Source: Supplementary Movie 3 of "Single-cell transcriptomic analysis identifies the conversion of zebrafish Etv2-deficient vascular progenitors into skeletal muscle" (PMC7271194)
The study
The authors study how early vascular and blood progenitors choose their fate in zebrafish embryos, and what the transcription factor Etv2 does in that choice. They combine single-cell RNA sequencing with imaging of embryos with and without working Etv2.

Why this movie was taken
It follows GFP-positive cells in a living embryo homozygous for etv2ci32Gt, carrying UAS:GFP. In this line Gal4 is inserted into the etv2 coding sequence, so it disrupts the gene and also drives GFP (green) in cells that have switched etv2 on; GFP marks these cells whatever they later become. Companion movies show heterozygous embryos, which keep one working copy. Single panel, trunk region, lateral view, anterior to the left. The GFP-positive cells start in the lateral plate mesoderm. Filming starts at the 9-10-somite stage; 52 frames. Frame interval, total duration and scale are not stated. The slanted black corners are the edges of the image field, not tissue.

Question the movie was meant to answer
In an embryo without working Etv2, how do the GFP-positive cells behave over time, in position, shape and number?

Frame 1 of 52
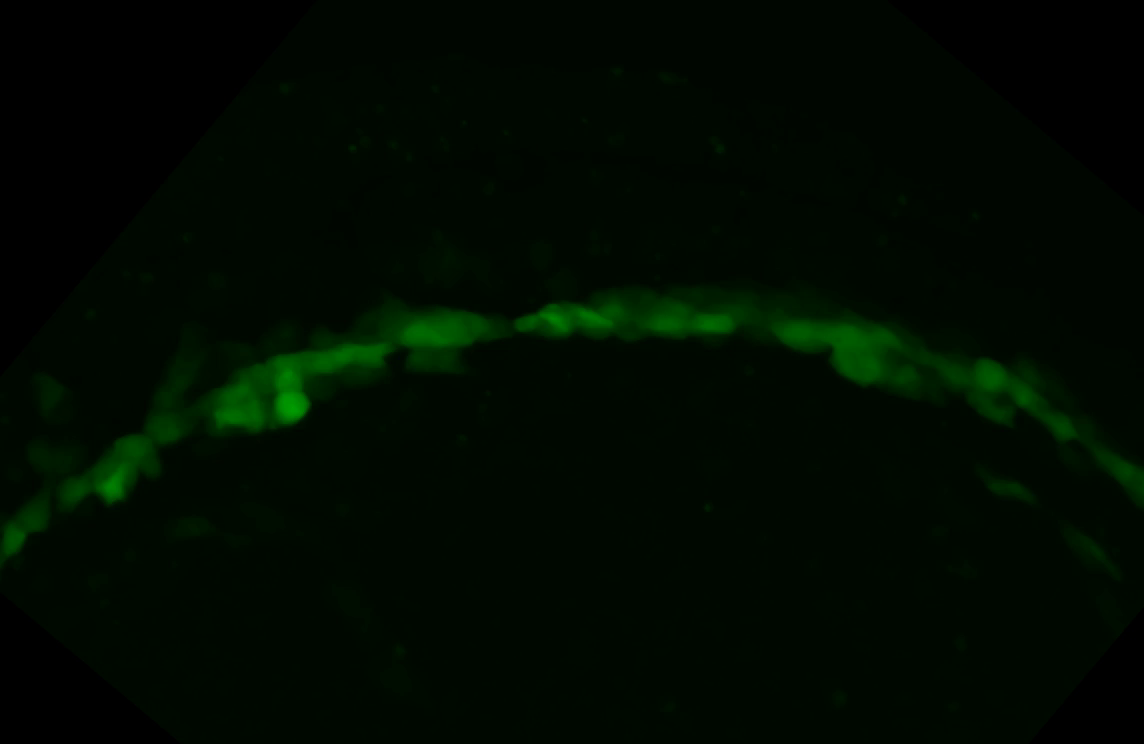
The cells being filmed are vascular and blood progenitors of the trunk lateral plate mesoderm, which lies along the flank of the embryo next to the yolk. In normal zebrafish, two such stripes, left and right, switch on etv2, an ETS-family transcription factor that activates endothelial genes and supports some blood lineages. Angioblasts then move medially beneath the somites and assemble the axial vessels, while neighbouring progenitors form blood. Here both etv2 copies are disrupted, yet the locus still drives Gal4, so GFP reports that a cell turned the gene on, not that it has working Etv2 or has become endothelium. The experiment asks whether such cells still migrate, elongate and survive, or whether they stall, die or take another path.

At this stage the progenitors have been specified far enough to activate the locus, and they lie in a nearly continuous stripe arching over the yolk. Many are closely packed, some stretched along the stripe, with thicker clusters between thin stretches; no vessel cord is evident. Anteriorly, a dim finger of cells already leans dorsally off the stripe, so a few may have started to leave. One bright, rounded cell at the ventral edge of an anterior cluster could be dividing or unhealthy. Fainter separate cells lie dorsal and ventral to the stripe; they probably express less GFP or lie deeper.

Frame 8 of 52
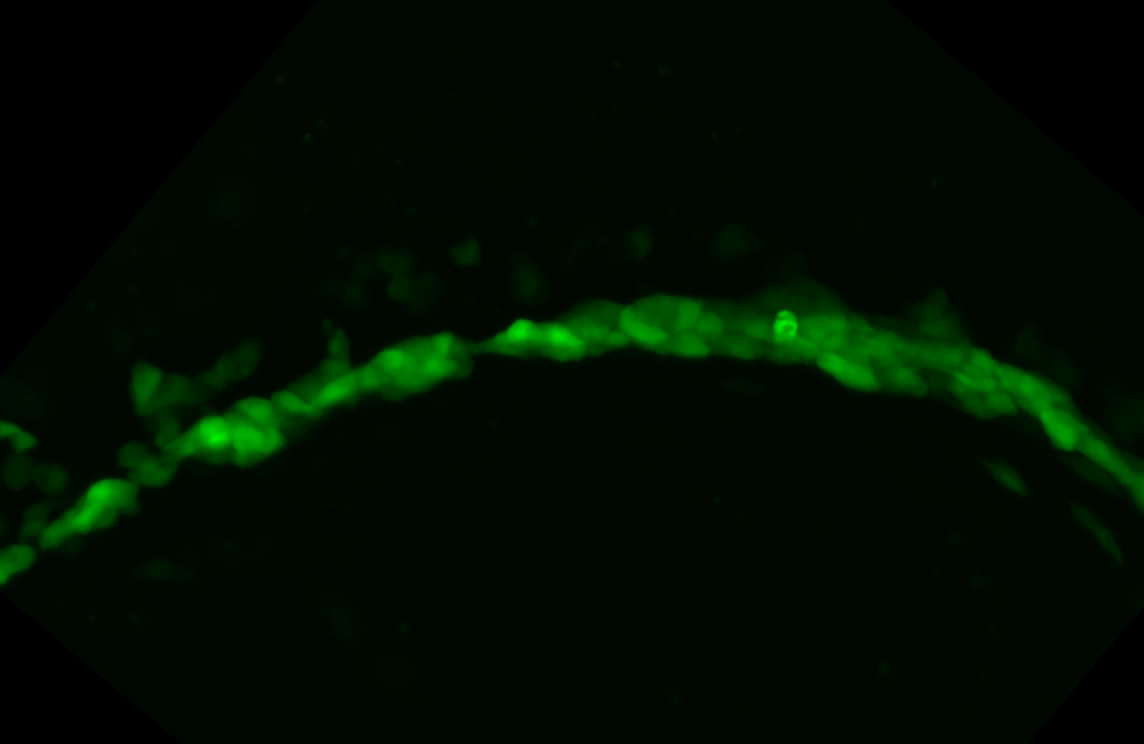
The mutant progenitors keep the etv2 locus active and stay mostly together, so working Etv2 is not needed to switch the gene on or hold this early stripe. GFP rises in many cells, probably because Gal4 and stable GFP accumulate; one whole-field dimming part-way is a display or exposure step, not loss of reporter. The stripe thickens posteriorly as rounded, tightly packed cells become distinct, through local crowding, division or cells becoming bright enough to see.

A minority lie dorsal to the stripe, by two routes. Several isolated cells and a loose dorsal group were already faintly present and mainly sharpen in place, which favours rising GFP over arrival. Anteriorly, in contrast, the dim finger of cells leaning off the stripe rounds up and folds into a small branching group just above it, and another cell pushes a narrow tip dorsally from the stripe. Without Etv2, then, some cells can still begin to leave.

In the posterior half, one cell becomes small and very bright with a dark centre, perhaps dying, though division is possible. The earlier bright anterior cell merges into its cluster, leaving its fate unclear.

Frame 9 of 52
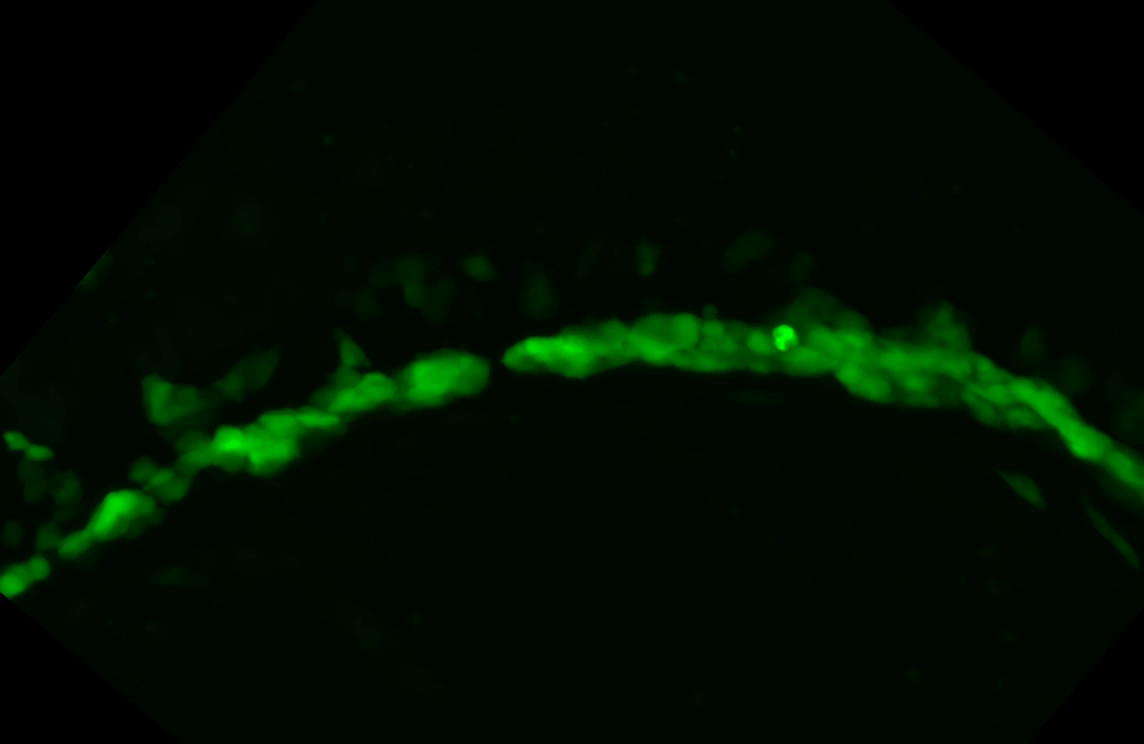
Contact between neighbouring progenitors in the mutant stripe is still being remodelled. The thin process that joined the anterior cluster to the cells behind it is gone, leaving a small gap. The cell that held it now ends in a short, tapered tip. The cell bodies on either side have barely separated beyond the shift shared by the whole tissue, so this looks like retraction or breakage of one slender contact rather than two groups migrating apart. A process too thin or dim to detect could still link them.

The cell reaching dorsally sharpens into a wedge with a pointed tip, so without working Etv2 at least some progenitors can still polarise and extend protrusions. It stays attached at its base, and the fainter dorsal cells largely keep their spacing, so no migration is evident in this step.

The small, very bright cell in the posterior half loses its dark centre and becomes a compact, lumpy body. That strengthens the case for condensation during cell death, though it is not proof, and no pair of daughter cells is evident.

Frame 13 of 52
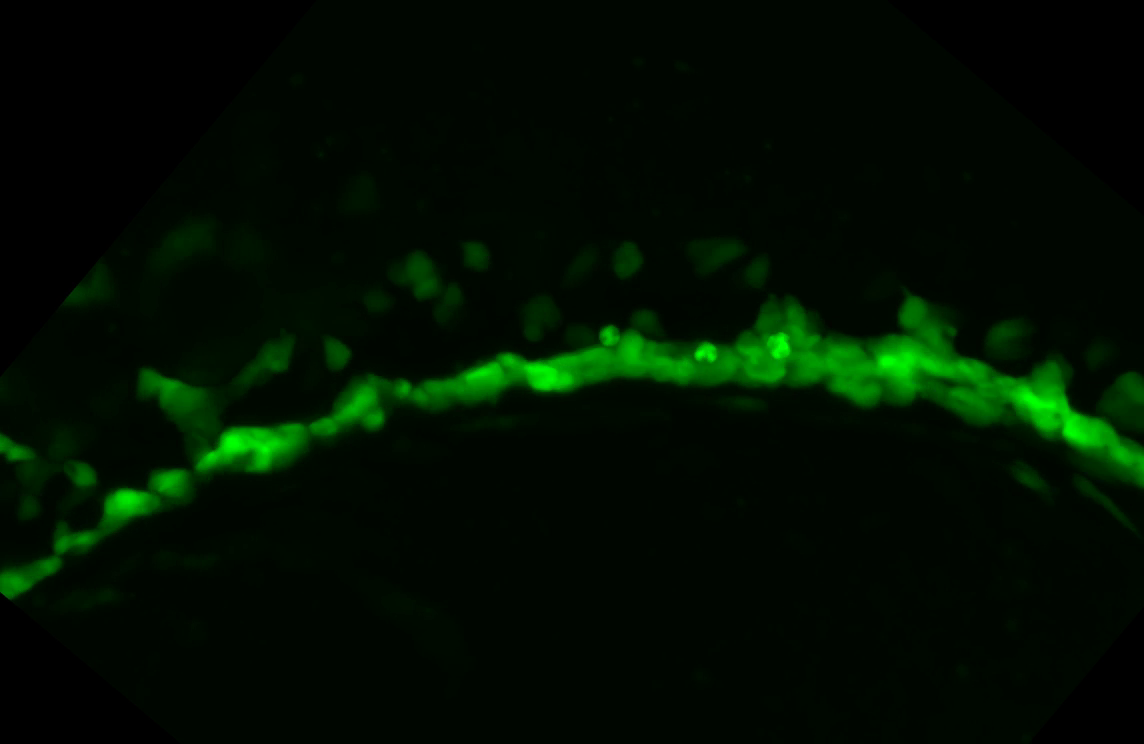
The mutant stripe is remodelling its contacts while a few of its cells probably die. The break behind the anterior cluster heals: the facing cells stretch along the stripe, touch, and form a slender continuous strand, so that lost contact was temporary and progenitors without Etv2 can still elongate and adhere to one another.

The small condensed posterior cell breaks into several bright lumps and then stays a knobbly cluster, and two similar bodies appear nearby, one within the stripe and one at its dorsal edge. A smaller round body also emerges on the thin anterior stretch, perhaps a first dying cell there. Fragmentation without two recognisable daughters favours apoptosis over division.

The dorsally pointing wedge cell is now free of the stripe, but it hardly advances, so lost contact explains this better than active migration. More posteriorly, cells bulge dorsally, one with a spiky tip, suggesting protrusive activity. The scattered dorsal cells become brighter and sharper but mostly keep their positions. They form no vessel cord, and the stripe is nearly all still in place. In the heterozygous companion embryo the anterior cells have already moved into a broad dorsal band by the same frame number, so mutant cells appear to lag, if the two movies share a frame interval.

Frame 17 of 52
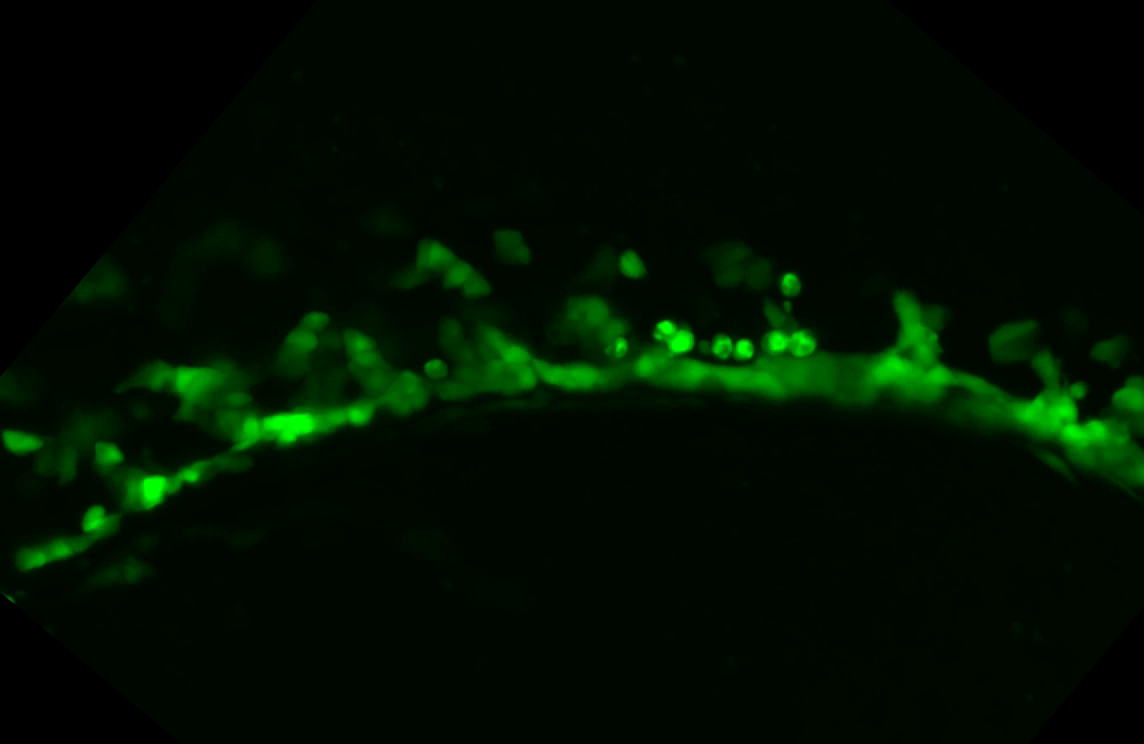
Two responses are now separating in the mutant progenitors: some probably die, while others leave the stripe dorsally. The few condensed bodies become a row of roughly eight bright, round ones along the stripe's dorsal edge, several lumpy or dark-centred. One lies farther dorsal with tiny fragments beneath it; it was a smooth cell that had risen off the stripe before it condensed. This strengthens the case for apoptosis, though one dying cell can yield several bodies, so they do not count deaths. Bodies that had lain within the stripe now sit on its edge, perhaps squeezed out by neighbours; the stripe beneath becomes smoother and more compact.

Anteriorly, living cells spread into a loose dorsal network. Cells from the stripe rejoin the detached wedge cell in a short column, and the dorsal cells behind it line up in a row. Between this column and the bright bodies, a fan of cells and a broad, dim mound lift off the stripe, and more posteriorly a bulge lengthens into a dorsal column. Without working Etv2, these progenitors can therefore still protrude and shift dorsally, as angioblasts normally do when heading to the midline, but no axial vessel cord has formed, and their identity remains open.

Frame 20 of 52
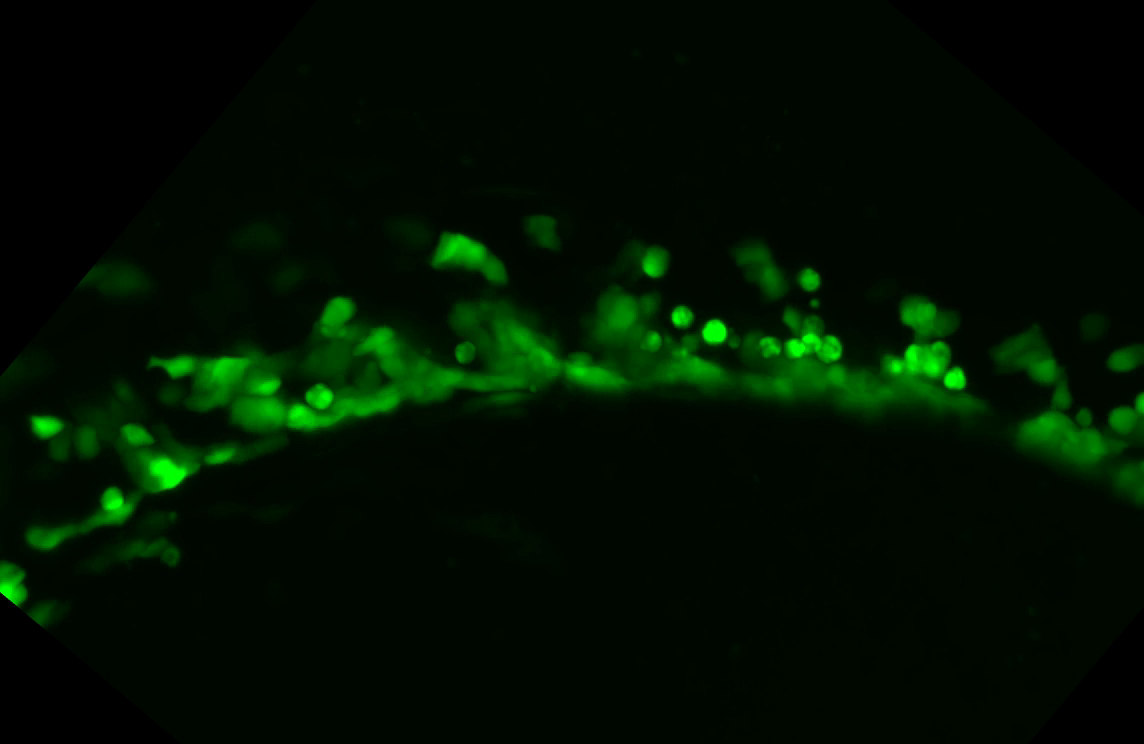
Probable cell death is spreading along the mutant stripe. The posterior dorsal column, which I had read as cells moving dorsally, largely breaks up: its base becomes a cluster of bright, round bodies while a rounded group stays above, so at least part of it was probably cells leaving the stripe to die. The stripe beneath dims and thins, and a gap opens just behind it, consistent with losing cells, though focus shift or tissue stretching could contribute.

Anteriorly, a bright cell within the stripe turns lumpy, rounds up on its dorsal edge, and then shows dark spots. That sequence supports dying cells being extruded by their neighbours, although division is not excluded for this cell. Nearer the front of the stripe, the slender strand of foremost cells parts from the cluster behind it, leaving a free, blunt end.

Other progenitors remain active. The foremost cell of the dorsal network extends a thin, curved process anteriorly, so losing Etv2 does not abolish protrusion. The dorsal cells still form no vessel cord.

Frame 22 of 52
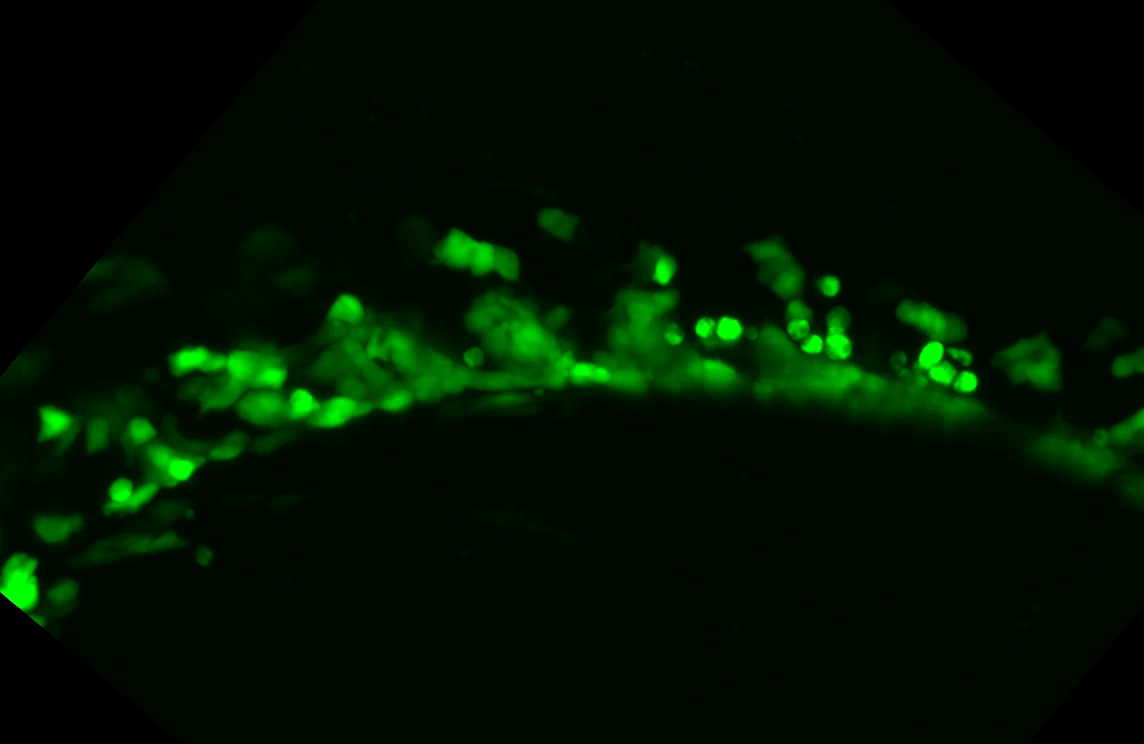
Progenitors without Etv2 still make protrusions and contacts but keep losing them. The foremost cell of the dorsal network withdraws its thin anterior process and becomes blunt, so that extension did not lead to forward movement. The anteriormost strand also breaks, leaving its end cell short and compact. Posteriorly, a dorsal cell tethered to the stripe loses its thinning tether and pulls into a polygonal body. Poor adhesion or loss of neighbours could explain these breaks.

The probable dying bodies change quickly. Two of them draw together, some of the smaller ones are no longer distinct, and the bodies around the posterior column have rearranged; clearance by phagocytes is possible, but none is marked here. The posterior stripe dims further, through cell loss or a shift in focus.

Between these bodies, a dim mound of living cells rises from the stripe, so dorsal displacement continues alongside probable death. The dorsal groups remain separate clumps, with no vessel cord. Anteriorly, the dark-spotted cell probably stays in place beside the stripe as one very bright body with a short tail; it yields no pair of daughters and does not break up.

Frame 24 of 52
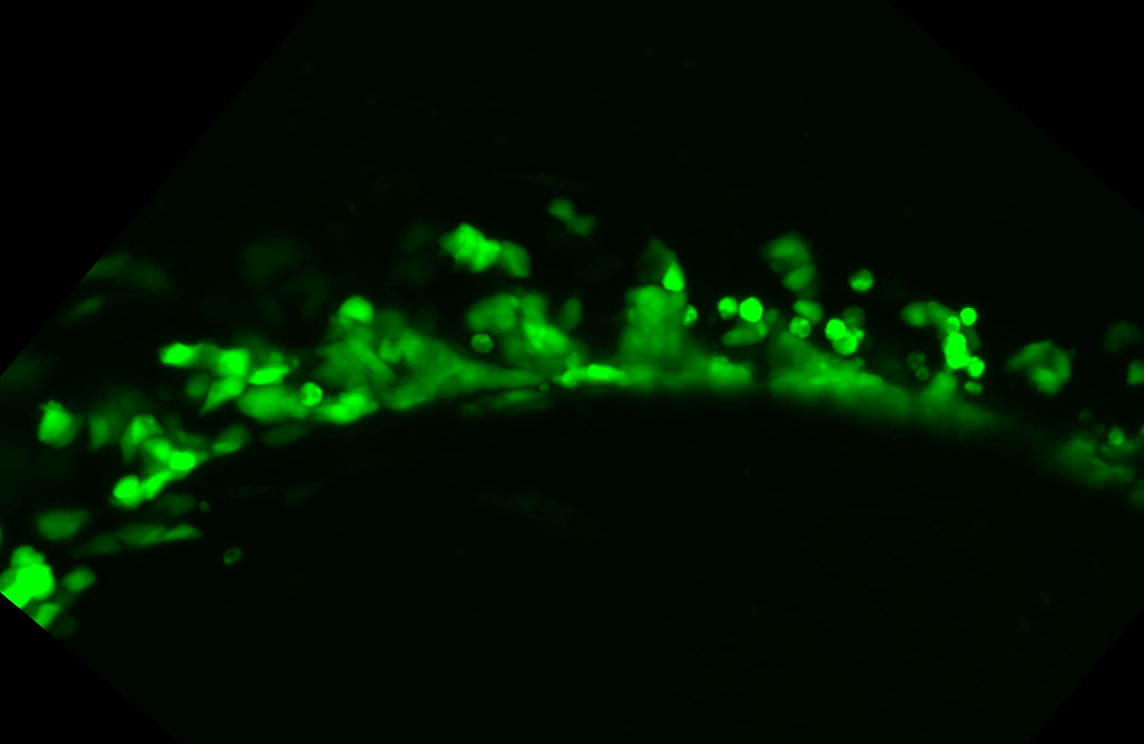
Probable apoptosis continues along the mutant stripe while the surviving progenitors keep changing shape. The posterior bright bodies, which lay slanted above the stripe, stack into a column reaching the curved dorsal cell group, and a small bump of living cells rises beneath them. The bodies probably do not crawl; neighbours pushing, or phagocytes that carry no label, could shift them. An isolated body dorsal to the stripe and another over the yolk both drift posteriorly and become patchy, which fits degradation.

Anteriorly, the dark-spotted cell is still a single round body beside the stripe. It neither fragments nor divides, so if it is dying, it is doing so far more slowly than the posterior cells.

Anterior to the bright bodies, the mound that had already lifted off the stripe becomes a taller, narrower column. Its top meets a separate cell that lay dorsal to it, which now sits on it as a teardrop-shaped tip; dorsal displacement without Etv2 therefore persists and lets cells regain contact. The most dorsal isolated cell pinches into two joined lobes, possibly dividing, although shape change or early fragmentation could look the same. The dorsal groups still have not joined into a vessel cord.

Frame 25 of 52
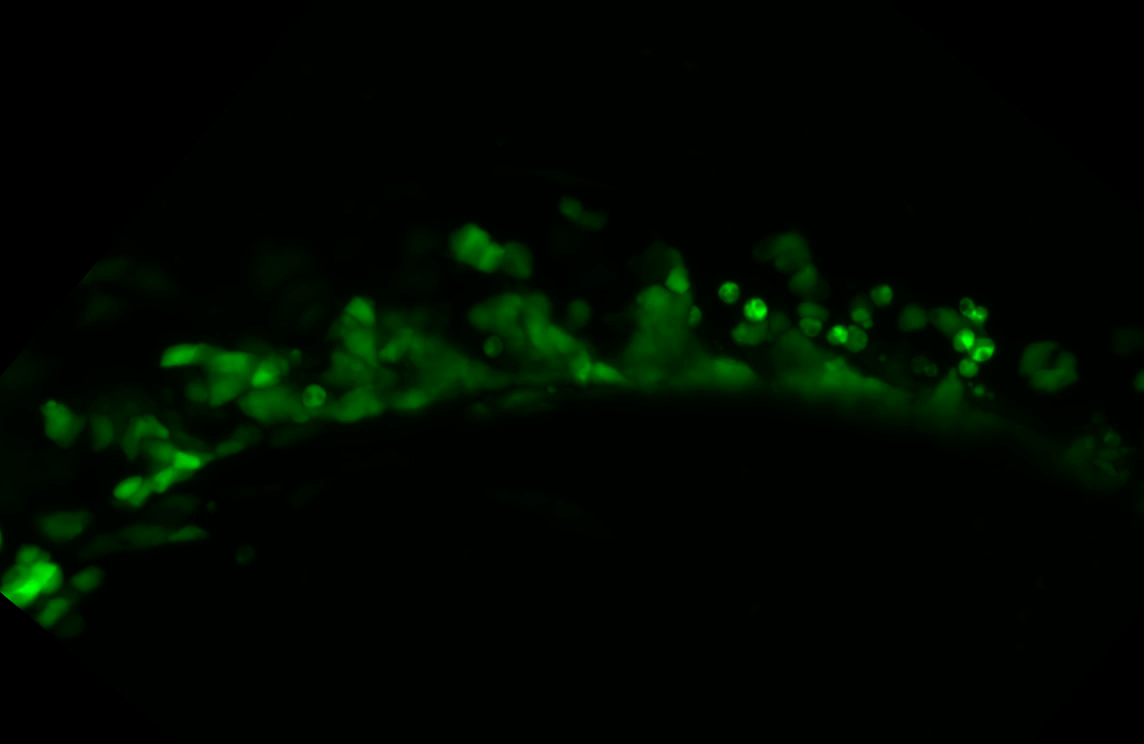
The mutant progenitors keep rearranging locally while the condensed bodies continue to break down. GFP dims across the whole field in one step, surely a change in imaging or display rather than cells losing the reporter, so brightness says nothing here about death or etv2 activity.

Bodies in the posterior column, which looked fused, now appear as separate round units divided by dark gaps and pockets. Reduced saturation explains part of that detail, but the bodies have also shifted, and the isolated dorsal one drifts farther posteriorly. The anterior dark-spotted cell stays round beside the stripe with no daughters, which makes division less likely and fits a dying cell.

Living cells remain plastic. In the anterior dorsal network, the foremost cell lengthens against its neighbour, while a cell below it loses its pointed ventral tip. Just behind, the cell capping a mound becomes wedge-shaped above a narrower stack. The most dorsal two-lobed cell stays joined, so division remains unproven. No vessel cord forms.

